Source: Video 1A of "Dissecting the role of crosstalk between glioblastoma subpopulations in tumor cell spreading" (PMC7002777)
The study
The authors use human U87 glioblastoma cells engineered to overexpress either wild-type EGFR (U87EGFRwt) or the mutant EGFRvIII (U87EGFRvIII), and measure how cells of each type move and space themselves, alone or together, using cell-cell distances.

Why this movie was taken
It is the U87EGFRwt half of a pair; Video 1B shows U87EGFRvIII. The pair was made to track daughter cells just after division. The cells are untreated, in 2D on laminin-coated 24-well plates. Grey is the transmitted-light image of the cells; green is nuclear-targeted GFP (NLS GFP-Luciferase virions), used to track nuclei. Not every cell in the frames looks green. Single panel, labelled U87EGFRwt. The black ellipse and arrows are drawn on; they are not explained in the text but presumably mark the cells to follow. Images were taken every 20 min and cells tracked for 18 h; methods for cell tracking give a 10x lens. No clock or scale bar is seen in the frames supplied.

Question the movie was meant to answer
How do U87EGFRwt daughter cells move relative to each other after a division, and how far apart do they get over time?

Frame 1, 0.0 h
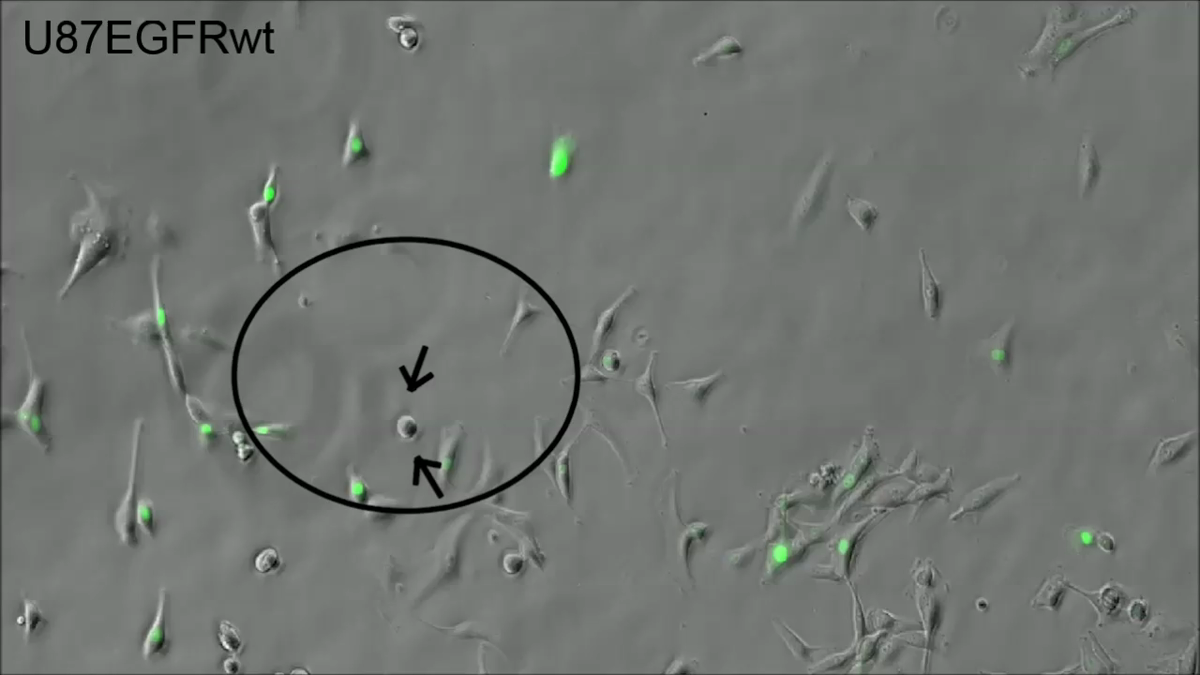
These human glioblastoma cells carry extra wild-type EGFR, a receptor that normally needs ligand such as EGF to signal, whereas EGFRvIII signals weakly without it. In other work, EGFR signalling through the Ras-ERK and PI3K pathways promotes division and motility. On laminin, integrins give the cells the grip to extend a leading process and pull the body after it. Most cells here are in that adherent state: thin spindles or tapered bodies with one or two long processes, many solitary, though some sit in a tight cluster. NLS-GFP marks the nucleus in only some cells, so transduction or expression is probably uneven.

The experiment asks what sisters do after division: stay together, or crawl apart and how far. The arrowed cell is compact, round and without processes, in largely open substrate with a few neighbours nearby. It has probably rounded up for mitosis, when a cell loosens its adhesions and stiffens its cortex to make room for the spindle. One frame cannot exclude a dying or poorly attached cell; division into two spreading daughters would settle it. It shows no clear GFP, so it may be unlabelled, or its reporter may have dispersed and dimmed after nuclear envelope breakdown.

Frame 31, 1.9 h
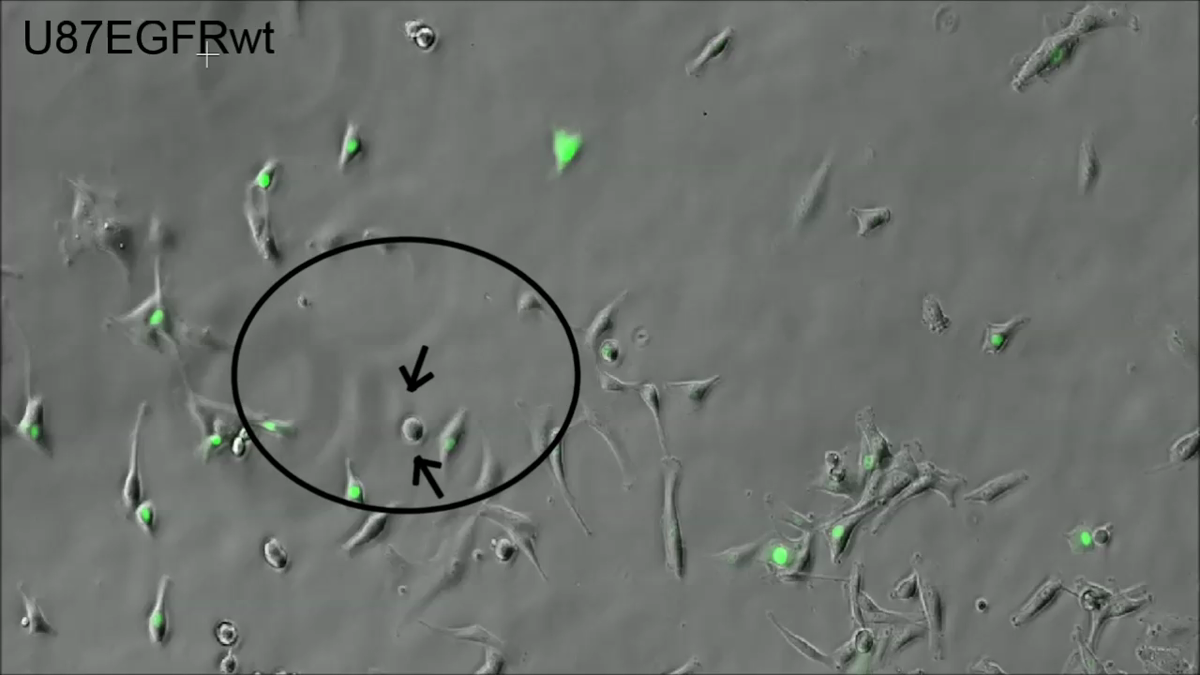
The arrowed cell is still a single round cell with no processes, next to a spread GFP-positive neighbour, so division has not begun. A cell can hold this shape while its chromosomes align and the spindle checkpoint delays anaphase. Nearly two hours, if the inferred times hold, is rather long for an unperturbed mitosis, so arrest or poor attachment remains possible.

The attached cells meanwhile remodel their shape more than they travel. Left of the ellipse, a GFP-positive spindle spreads into a several-armed cell. Its narrow nucleus becomes rounder, probably because the surrounding cell body no longer squeezes it, and the thick link toward its lower neighbours thins to a thread. Further up, a tapered cell flattens broadly, while the small cell inside the ellipse's upper edge loses its long process. This probably reflects actin-driven protrusion gripping laminin, balanced by myosin-driven retraction; whether EGFR drives it cannot be told here.

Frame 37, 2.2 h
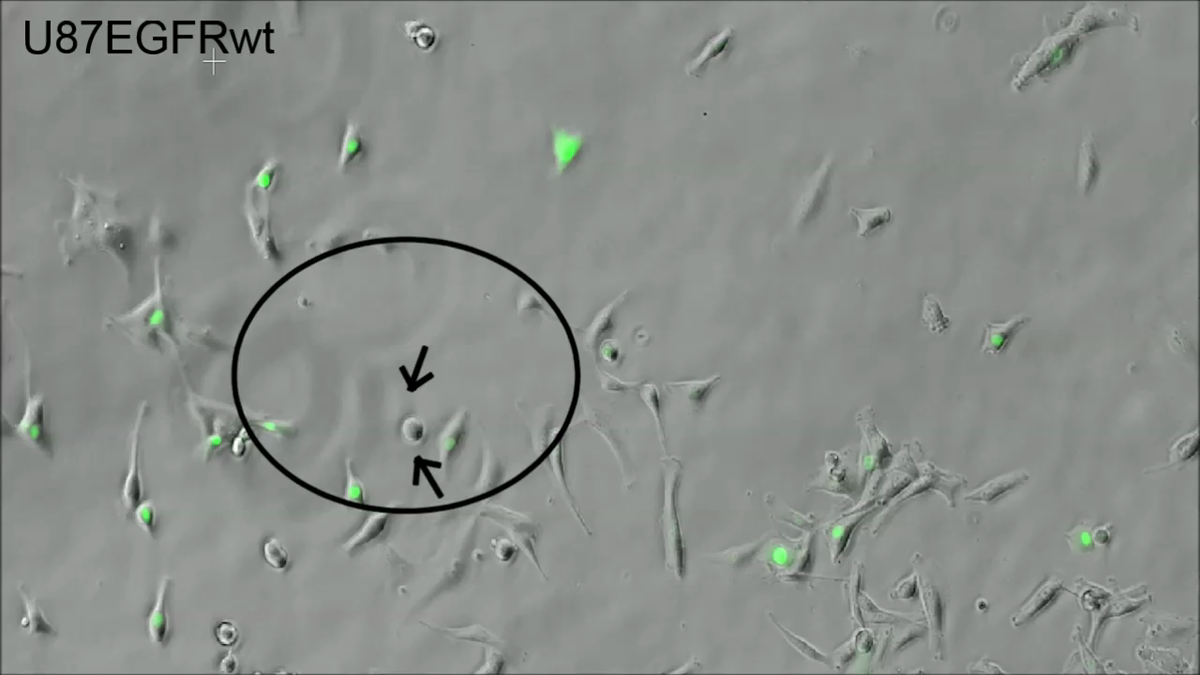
The cells did not visibly change over this interval. The arrowed cell is still single and round, with no elongation, cleavage furrow or new process, so neither anaphase nor respreading onto the laminin has begun. Its GFP-positive neighbour keeps the same shape, position and nuclear signal, and the attached spindles elsewhere hold their processes in place.

About 20 minutes is short for a glioblastoma cell to move its whole body, but its protrusions would normally shift a little in that time. Stillness across the whole field therefore suggests that the two frames may largely repeat one exposure, so they add little to the estimate of how long the cell has been round. Metaphase, mitotic arrest and poor attachment all remain possible, and there are still no sisters whose separation could be measured.

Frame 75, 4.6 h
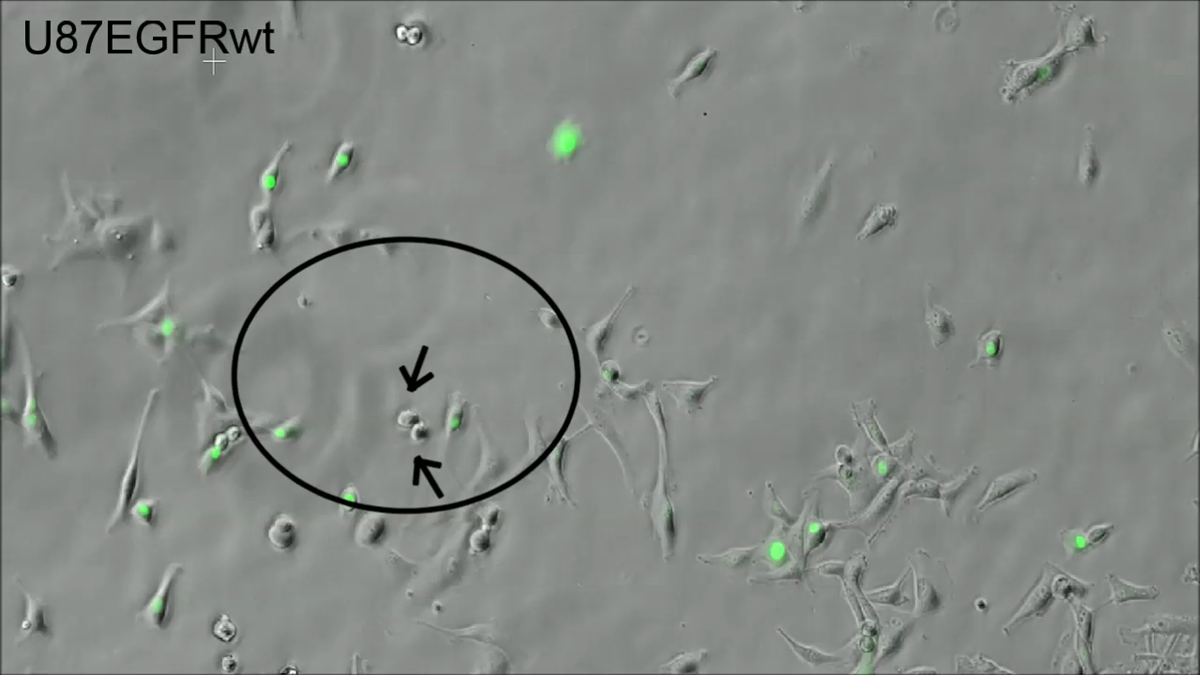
The arrowed cell has divided: the single sphere is replaced by two smaller round sisters, still touching. This makes mitosis the explanation for its rounding and argues against arrest or poor attachment. Anaphase and furrowing fell between exposures; an actomyosin ring normally pinches the cell in two, often leaving a midbody bridge not resolved here. The sisters appear in one step and then stay unchanged, as does the whole field, so exposures are probably repeated. My earlier concern about a long mitosis therefore rested on unreliable times.

Their separation is only about one cell diameter, set by division rather than crawling. Neither has extended a process, so they probably must rebuild integrin adhesions before migrating. Neither shows clear GFP; nuclear import may not have recovered, but the lineage is more likely unlabelled.

Just below the ellipse, a spindle has drawn in to a compact, rounded body, perhaps entering mitosis. The several-armed GFP-positive cell to the left has shortened its upper arm.

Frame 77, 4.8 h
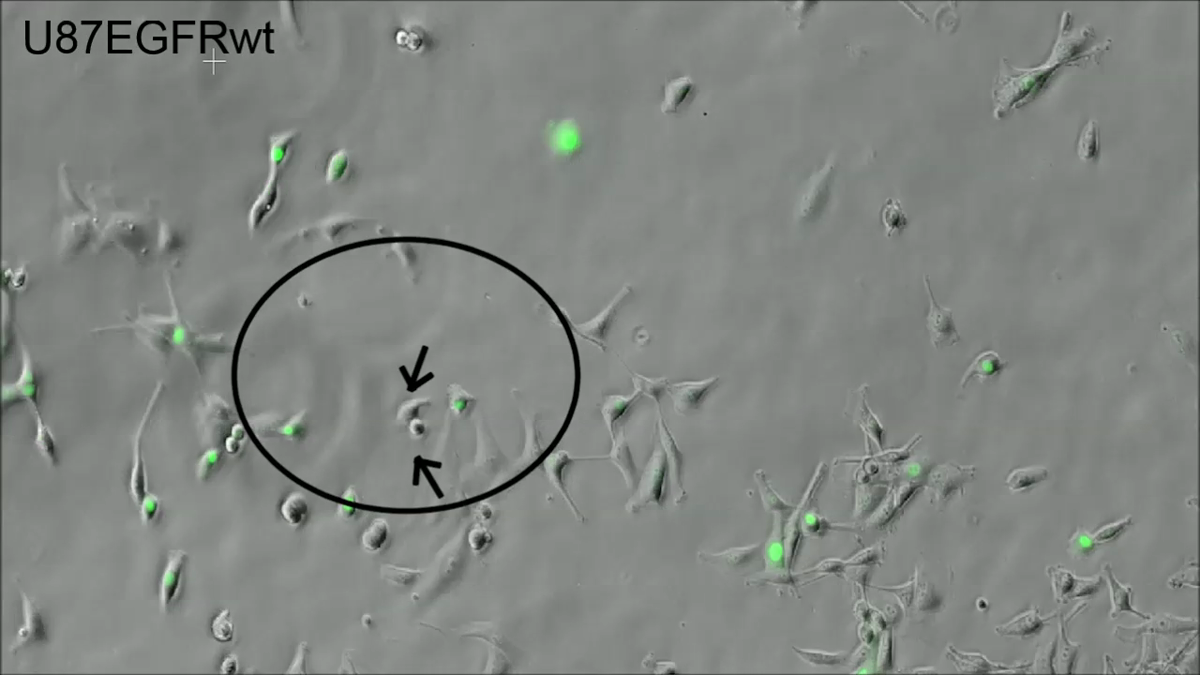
The two sisters have begun to behave differently. The upper one has flattened into a curved, elongated shape, so it has probably rebuilt integrin adhesions to laminin and resumed actin-driven protrusion, while the lower one is still round. They remain next to each other, so respreading has started before any real separation. The lag may reflect chance differences in adhesion or cortical relaxation, and a remaining midbody bridge could still tether them. Neither shows clear GFP, which favours an unlabelled lineage.

Above and left of the ellipse, a GFP-positive cell has become a smooth oval whose signal now fills much of the body instead of a compact nucleus. That fits nuclear envelope breakdown releasing the NLS reporter at mitotic entry, though only a later division would confirm it. The unlabelled cell that rounded just below the ellipse is now bean-shaped with a slight notch, perhaps an early furrow.

The several-armed cell has re-extended its upper arm, and the long spindle below it has drawn in its rear process while keeping its body level and its leading process extended. Such field-wide change suggests that more time passed than the labels imply.

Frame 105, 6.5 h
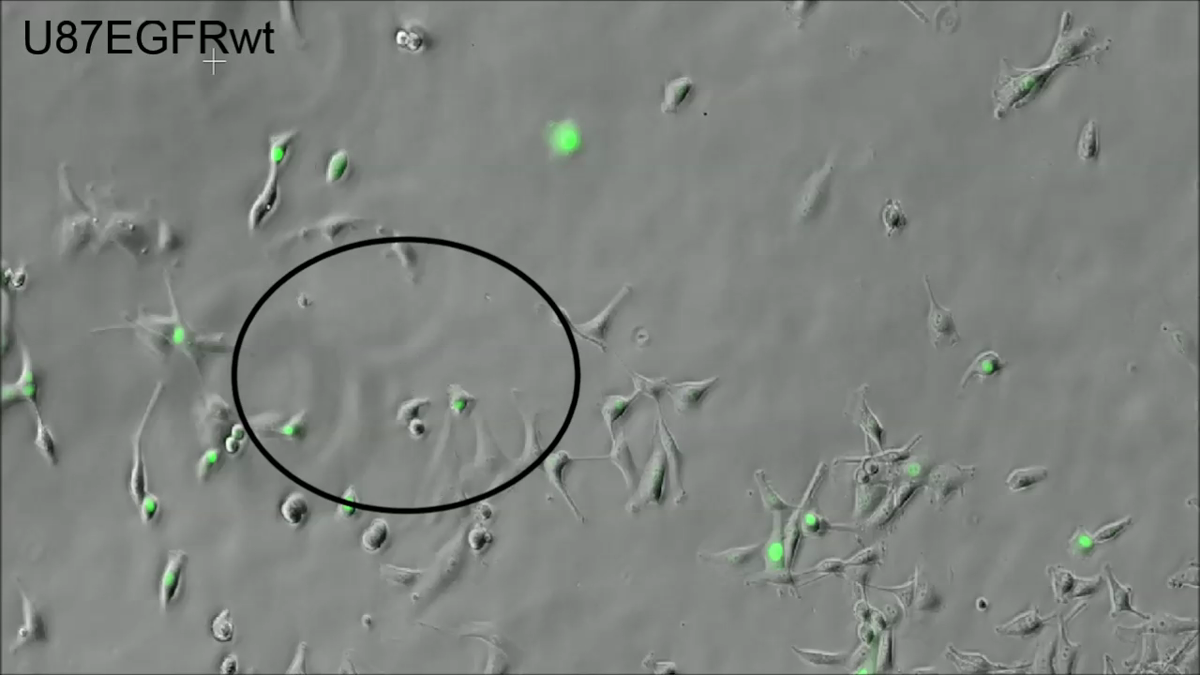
The sisters show no visible progress over this interval. The upper one is still a curved, partly flattened cell, the lower one is still round, and they remain side by side, so respreading has begun in only one of them and their separation is still what division gave them. Only the drawn arrows have gone.

The whole field is equally still, including thin processes that migrating glioblastoma cells would normally extend or retract within 1.7 h. The cells have therefore not paused together; this is probably one exposure held on screen. The lower sister's delay should not be read as lasting hours, and the pair's closeness here is not evidence of a lasting tether or slow migration. Likewise, the oval cell with diffuse GFP has neither divided nor regained a compact nuclear signal, but a held image cannot test whether it is in mitosis.

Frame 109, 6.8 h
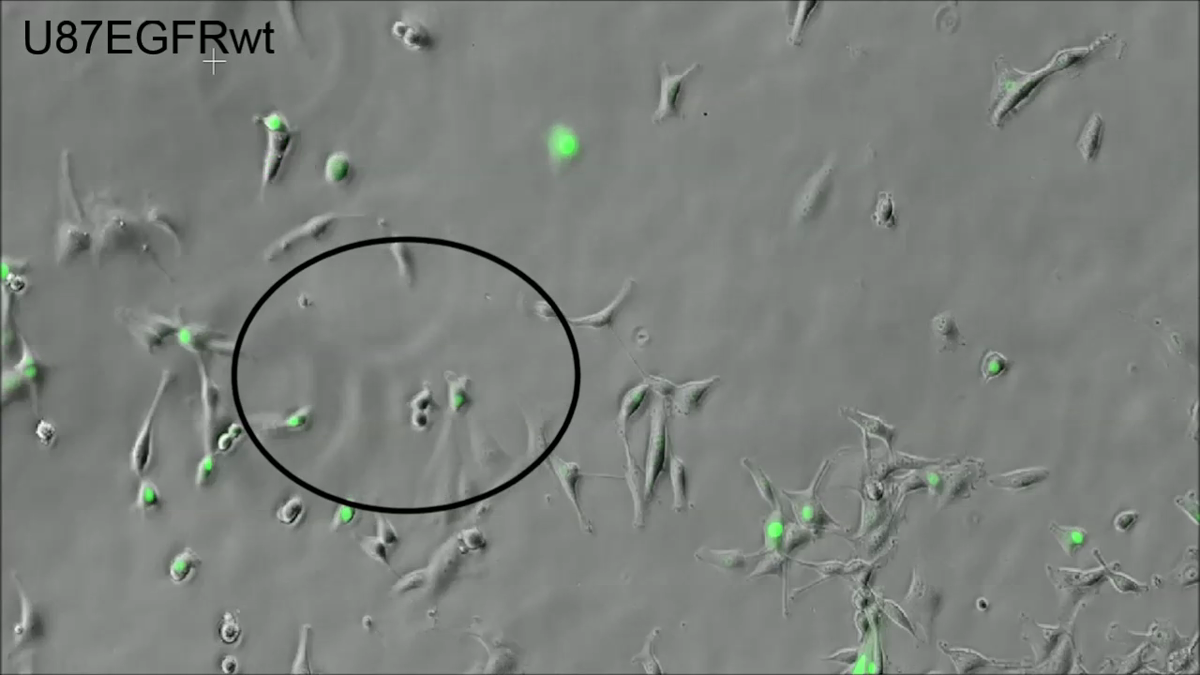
A second, unlabelled division has produced daughters that respread faster than the tracked pair. Just below the ellipse, where the bean-shaped cell lay, there are now two tapered cells with thin processes, still close together. The furrow itself was not seen, but two smaller attached cells replacing one rounded cell make mitosis the likely reading.

The tracked upper sister has instead drawn in its broad, curved edge. It keeps only short, ruffled projections, mainly on the side away from its partner, and the pair sits as a tight column still in contact. Its first adhesions to laminin probably supported protrusion but not a spread body; cortical myosin tension or a midbody bridge could contribute. Neither sister has crawled away.

Attached cells show that the substrate supports motility. The several-armed cell has withdrawn its upper and left arms while a flattened neighbour below it has narrowed into a spindle. Nearby, the long spindle has shortened its leading process and moved its body up toward it.

The oval cell has become rounder with its GFP still diffuse, strengthening the case for mitosis, though it has not divided. Toward the lower left, another GFP-positive spindle has rounded up, but its signal stays compact, so it has probably retracted rather than entered mitosis.

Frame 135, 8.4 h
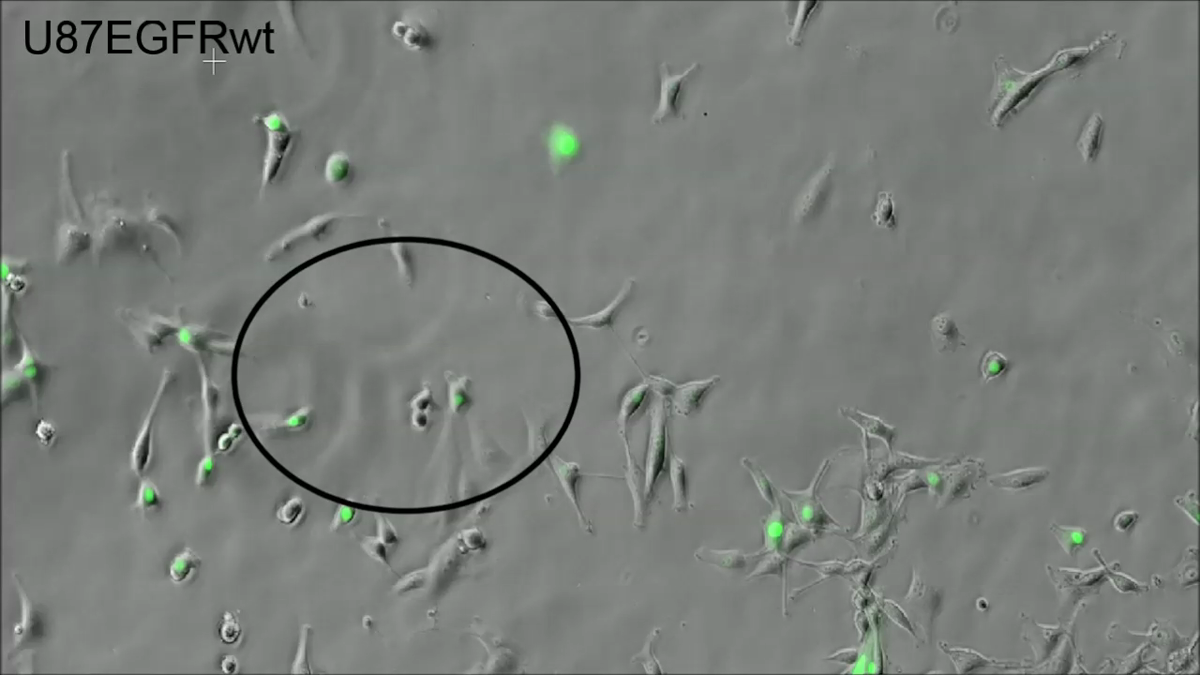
The tracked sisters have not visibly changed: they remain a touching pair, the lower one compact and the upper one with only short projections on the laminin, so neither has fully respread or begun to crawl away. Their separation is still about what division gave them. The two tapered daughters below the ellipse also keep their places and processes.

The oval cell above the ellipse has not progressed either; it keeps its diffuse GFP without a furrow or a re-formed compact nucleus. The rounded GFP-positive cell toward the lower left is still single, with a compact signal.

Every attached cell, down to the fine thread joining a curved spindle to the cluster right of the ellipse, also keeps its shape. Actin-driven protrusions in motile glioblastoma cells would normally shift within 1.6 h, so this is probably another held exposure rather than a shared pause. It therefore cannot show that the sisters adhere to each other or are slow to migrate, nor that the oval cell is arrested in mitosis.

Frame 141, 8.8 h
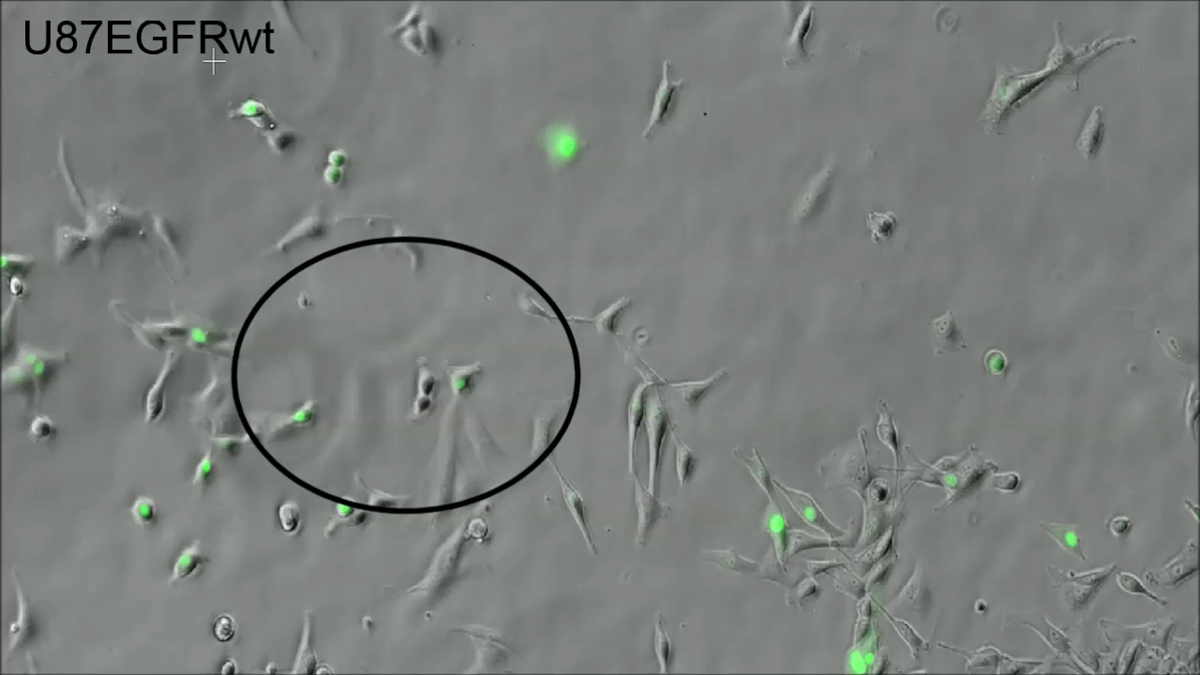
The oval GFP-positive cell above and left of the ellipse has divided into two small, round, touching daughters, confirming mitosis. Both carry the reporter, still spread through much of each body, so their nuclei have probably not finished re-forming and reimporting the NLS cargo. In the open area right of the ellipse, another GFP-positive cell has rounded and its compact signal has spread through the body, so it has probably now entered mitosis.

The tracked sisters are slightly further along: the upper one has lengthened with a short process leading away from its partner, while the lower one is beginning to taper. The pair has shifted by nearly a cell diameter in the direction of that process without coming apart, so the upper sister may be gaining grip on laminin while contact holds them together. The unlabelled daughters below the ellipse have meanwhile probably moved about one and a half round-cell diameters apart, one spreading thin arms at the ellipse's edge and the other lying against a GFP-positive cell.

At the ellipse's left edge, a tight pair of rounded bodies has given way to flattened, thin-armed cells, one with faint GFP. They may be older daughters that have respread, though their division was not seen and the bodies could simply have detached.

The rounded GFP-positive cell toward the lower left has become tapered again without dividing, so it had probably retracted temporarily.

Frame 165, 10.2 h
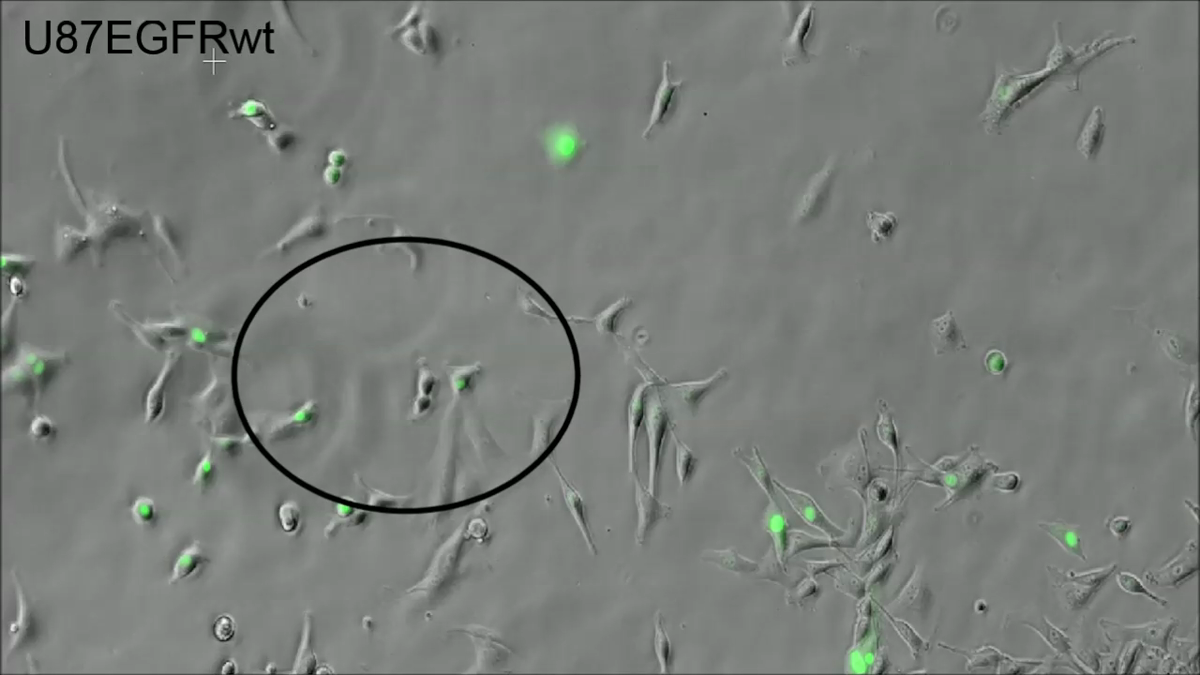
The cells did not visibly change over this interval. The tracked sisters still touch, with the upper one holding its short process and the lower one slightly tapered, so this attempt at spreading has neither gained further grip on the laminin nor collapsed. Their separation remains close to what division gave them.

The newly divided GFP-positive daughters also stay round and paired, with the reporter no more concentrated into compact nuclei, and the round GFP-positive cell right of the ellipse keeps its diffuse signal. Nuclear re-formation and import usually proceed within an hour or so of anaphase, and thin processes such as those joining the cells right of the ellipse would normally shift in that time. Stillness in dividing and migrating cells alike again points to one exposure held on screen. The interval therefore says nothing about how long the sisters stay together, and the number of distinct exposures is a safer guide to their pace than the labelled hours.

